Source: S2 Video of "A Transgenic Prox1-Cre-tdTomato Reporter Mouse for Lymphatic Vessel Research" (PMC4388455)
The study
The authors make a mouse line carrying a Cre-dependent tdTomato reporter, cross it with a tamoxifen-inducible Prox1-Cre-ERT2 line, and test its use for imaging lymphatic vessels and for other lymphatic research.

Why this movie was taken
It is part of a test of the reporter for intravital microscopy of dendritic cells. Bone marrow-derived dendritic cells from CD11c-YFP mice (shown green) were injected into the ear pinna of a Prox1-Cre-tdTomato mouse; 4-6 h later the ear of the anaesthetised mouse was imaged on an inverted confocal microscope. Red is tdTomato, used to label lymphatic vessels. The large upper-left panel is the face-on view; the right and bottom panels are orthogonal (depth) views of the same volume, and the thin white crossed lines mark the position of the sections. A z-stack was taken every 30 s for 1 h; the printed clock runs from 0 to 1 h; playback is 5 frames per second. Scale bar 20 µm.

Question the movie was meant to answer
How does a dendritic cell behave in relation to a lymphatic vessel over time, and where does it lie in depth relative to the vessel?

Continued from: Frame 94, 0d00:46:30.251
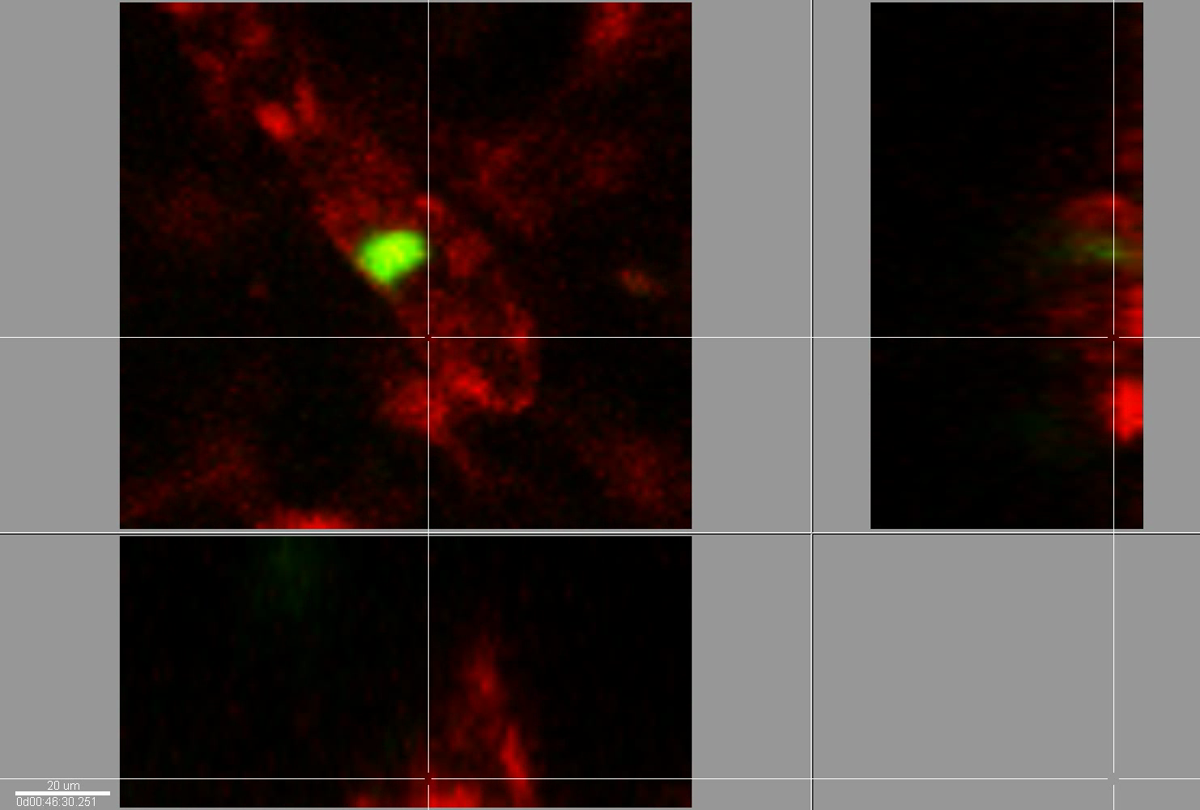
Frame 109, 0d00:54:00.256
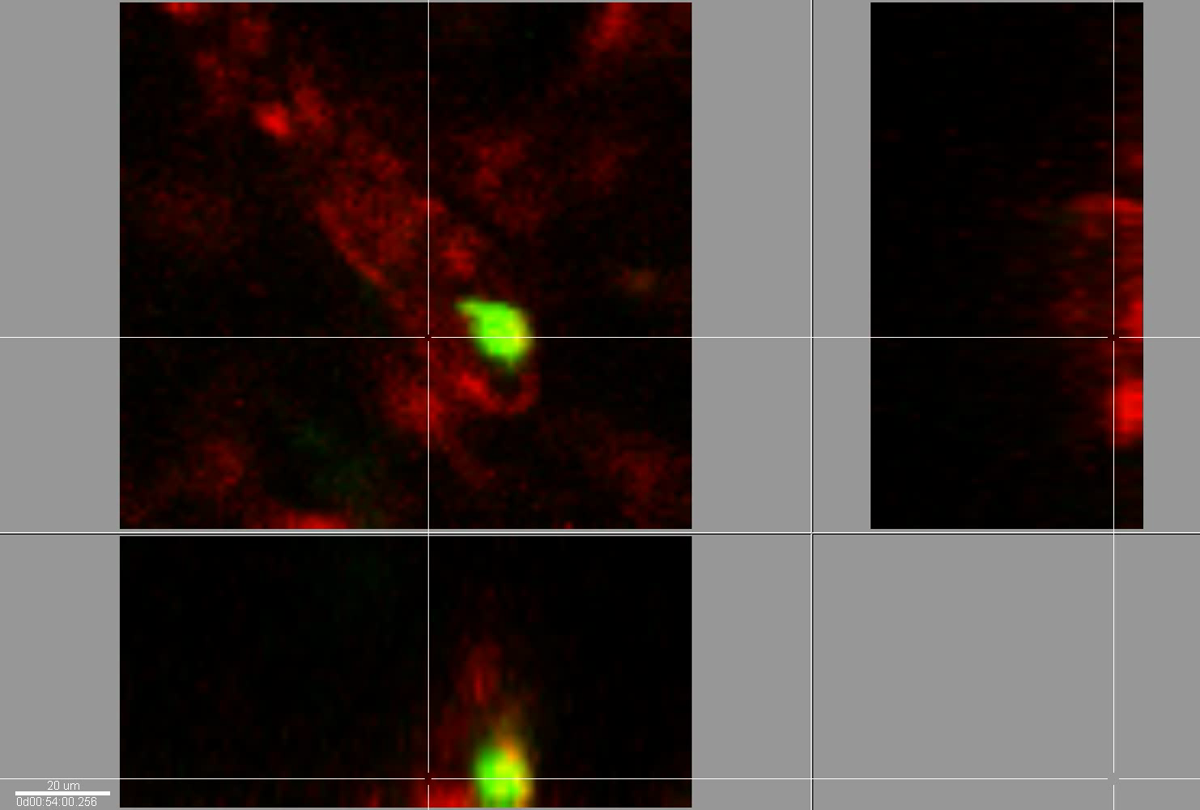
The dendritic cell now patrols the blind end of the lymphatic, crawling back and forth. It comes back about 15 µm toward the tip between 46.5 and 48 min, reaches the far wall by about 50 min and the tip at about 50.5 min, then crosses to the near margin by 51.5 min. By 53 min it has run roughly 24 µm back up the vessel from the tip, and a minute later it is 17 µm down again, against the far wall near the tip. Travel in both directions, at about 7-17 µm/min, is hard to explain by steady lymph flow and fits active crawling.

The body changes from round to wedge-shaped to elongated, and now trails a short process pointing up the vessel, probably a contracting rear. Its track stays within the tdTomato-positive margins, and depth sections place it beneath the arched wall at 53 min and against the far wall now, strengthening the luminal reading. In other work, dendritic cells crawl inside capillaries at about 6-8 µm/min with frequent turns; CCL21 biases their direction, and in inflamed vessels ROCK helps release the rear from ICAM-1 [PMC6426755]. None of these molecules is imaged here.

Weak YFP also appears in the interstitium below the tip, probably another dendritic cell, without contact.

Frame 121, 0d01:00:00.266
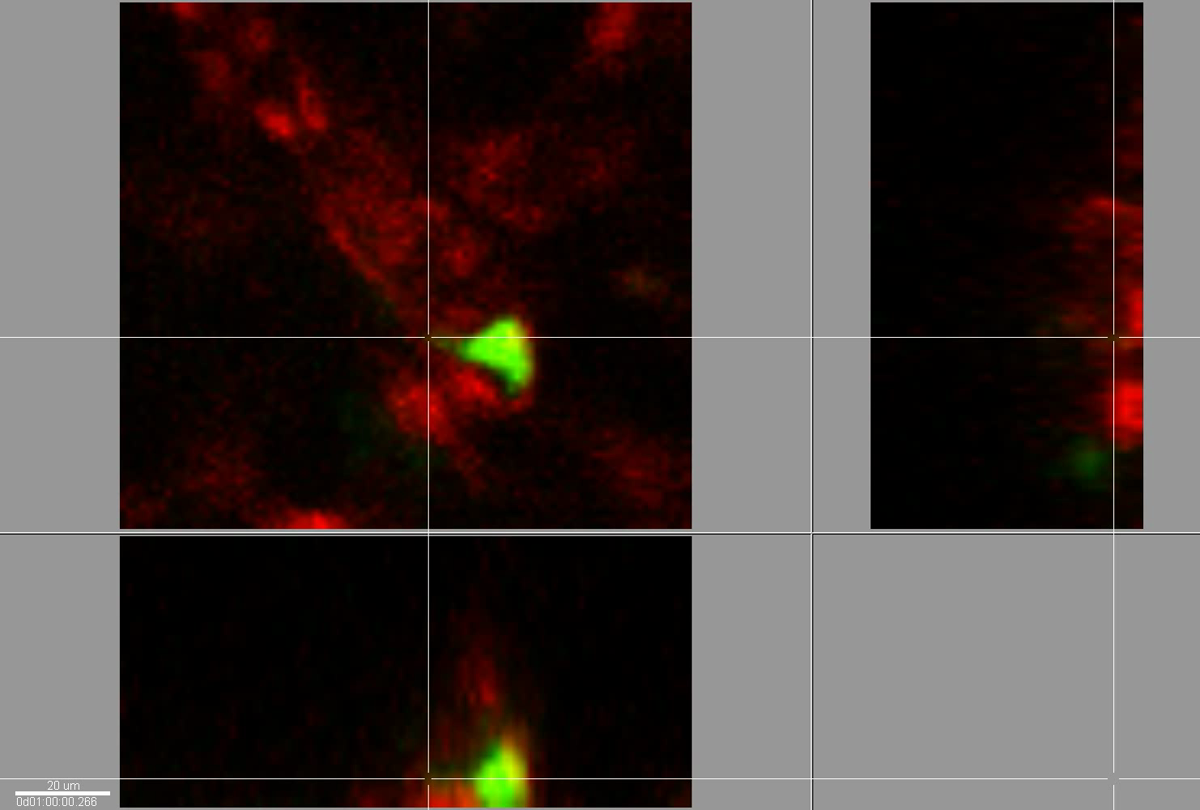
The dendritic cell ends the hour still patrolling the lymphatic's blind end. It moves about 10 µm into the tip by 55 min and spreads against the wall, then turns and runs roughly 25 µm up the vessel between 56 and 57.5 min. It turns again, dims as it shifts several µm in depth, rounds up near the near margin, and crosses about 12 µm to the far wall in the last minute. Its broad front flattens against the endothelium while a thin process points back along its path, supporting a contracting rear.

Each time it leaves the tip, a tdTomato-positive rim remains around a dark space it had just filled, and a depth section again shows it beneath the arched wall. Together these make a luminal position the best reading, though the crossing itself was never resolved. Without steady net progress, crawling rather than flow probably sets its path here; its pace has averaged about 12 µm/min since it first left the tip.

A weak interstitial cell now approaches the outside of the tip at roughly 5 µm/min and stops within a few µm of the tdTomato-positive wall, without visible entry. Faint YFP also returns along the vessel's outer flank, so dendritic cells still gather outside this lymphatic end.

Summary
Dendritic cells leave skin through initial lymphatics. In other work, CCL21 from the endothelium guides CCR7-bearing cells to gaps in the wall; they then crawl inside before lymph flow carries them away. Here a tdTomato-positive vessel about 20-24 µm wide, with a rounded, probably blind tip, keeps its shape for an hour while YFP-positive cells move around it. Early YFP is faint, but the wider-field recording of the same ear links it into two cells: one lingers along the vessel's outer flank, the other lies in the interstitium near the tip. Between 14 and 16.5 min the interstitial cell crawls up to the outer wall at 3-4 µm/min. It pushes into the margin by about 20.5 min, then holds there, alternately stretching across the vessel and pulling back until about 35 min. It then leaves that site and moves to the tip. From 44 to 46.5 min it runs about 34 µm back along the vessel, then patrols to and fro, ending at the far wall at 60 min. The flank cell follows to the contact site but never visibly enters, nor do the other cells. The YFP that flashes at the tissue edge up to 23 min is a large branched cell extending in from just outside the field, beside a compact tdTomato-positive body that is probably not a lymphatic.

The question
The movie answers partly. The dendritic cell approaches, contacts the wall, lingers there, then moves within the vessel's outline without leaving it. Its depth changes from about 12 µm off the chosen plane, mostly outside the wall (16.5 min), to about 6 µm, above the tdTomato-positive floor and beside the far wall (31.5 min). At 45.5-46 min a depth section cuts its whole body beneath the arched wall, and at 60 min its body lies against the far wall. A luminal position is the best reading. The crossing itself is unresolved: axial blur, fixed sections, a vessel cut by the stack edge and fading tdTomato leave the near wall untraceable.

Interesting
1. The cell reverses repeatedly, averaging about 12 µm/min with runs up to about 17, several times its approach speed and above the 6-8 µm/min reported for dendritic cells in initial lymphatics [PMC6426755]. Active crawling probably outweighs flow at a blind end. I am confident of the reversals, less so of the cause. Tracking luminal beads alongside the cell, with CCL21 blockade, would test it; ROCK inhibition would too, though its known role in crawling is in inflamed vessels.

2. The cell spends roughly 15 min at the near margin, stretching and retracting, before it commits. Getting its nucleus or rear through the wall could be the slow step, or it could be held by adhesion, such as LYVE-1 binding to hyaluronan, which supports docking in other work [PMC8008951]. Confidence is moderate for the pause, low for the mechanism. Nuclear, VE-cadherin and collagen IV labels, or LYVE-1 blockade, would help.

3. One cell works into the margin within about 5 min of contact, while the flank cell stays along the same outer wall for some 40 min without visible entry. Being beside a lymphatic may not be enough: entry may need a permissive gap, or a cell with more CCR7. With one cell of each kind this could be chance. Mapping many contacts against CCL21, basement membrane gaps and CCR7 level would tell.

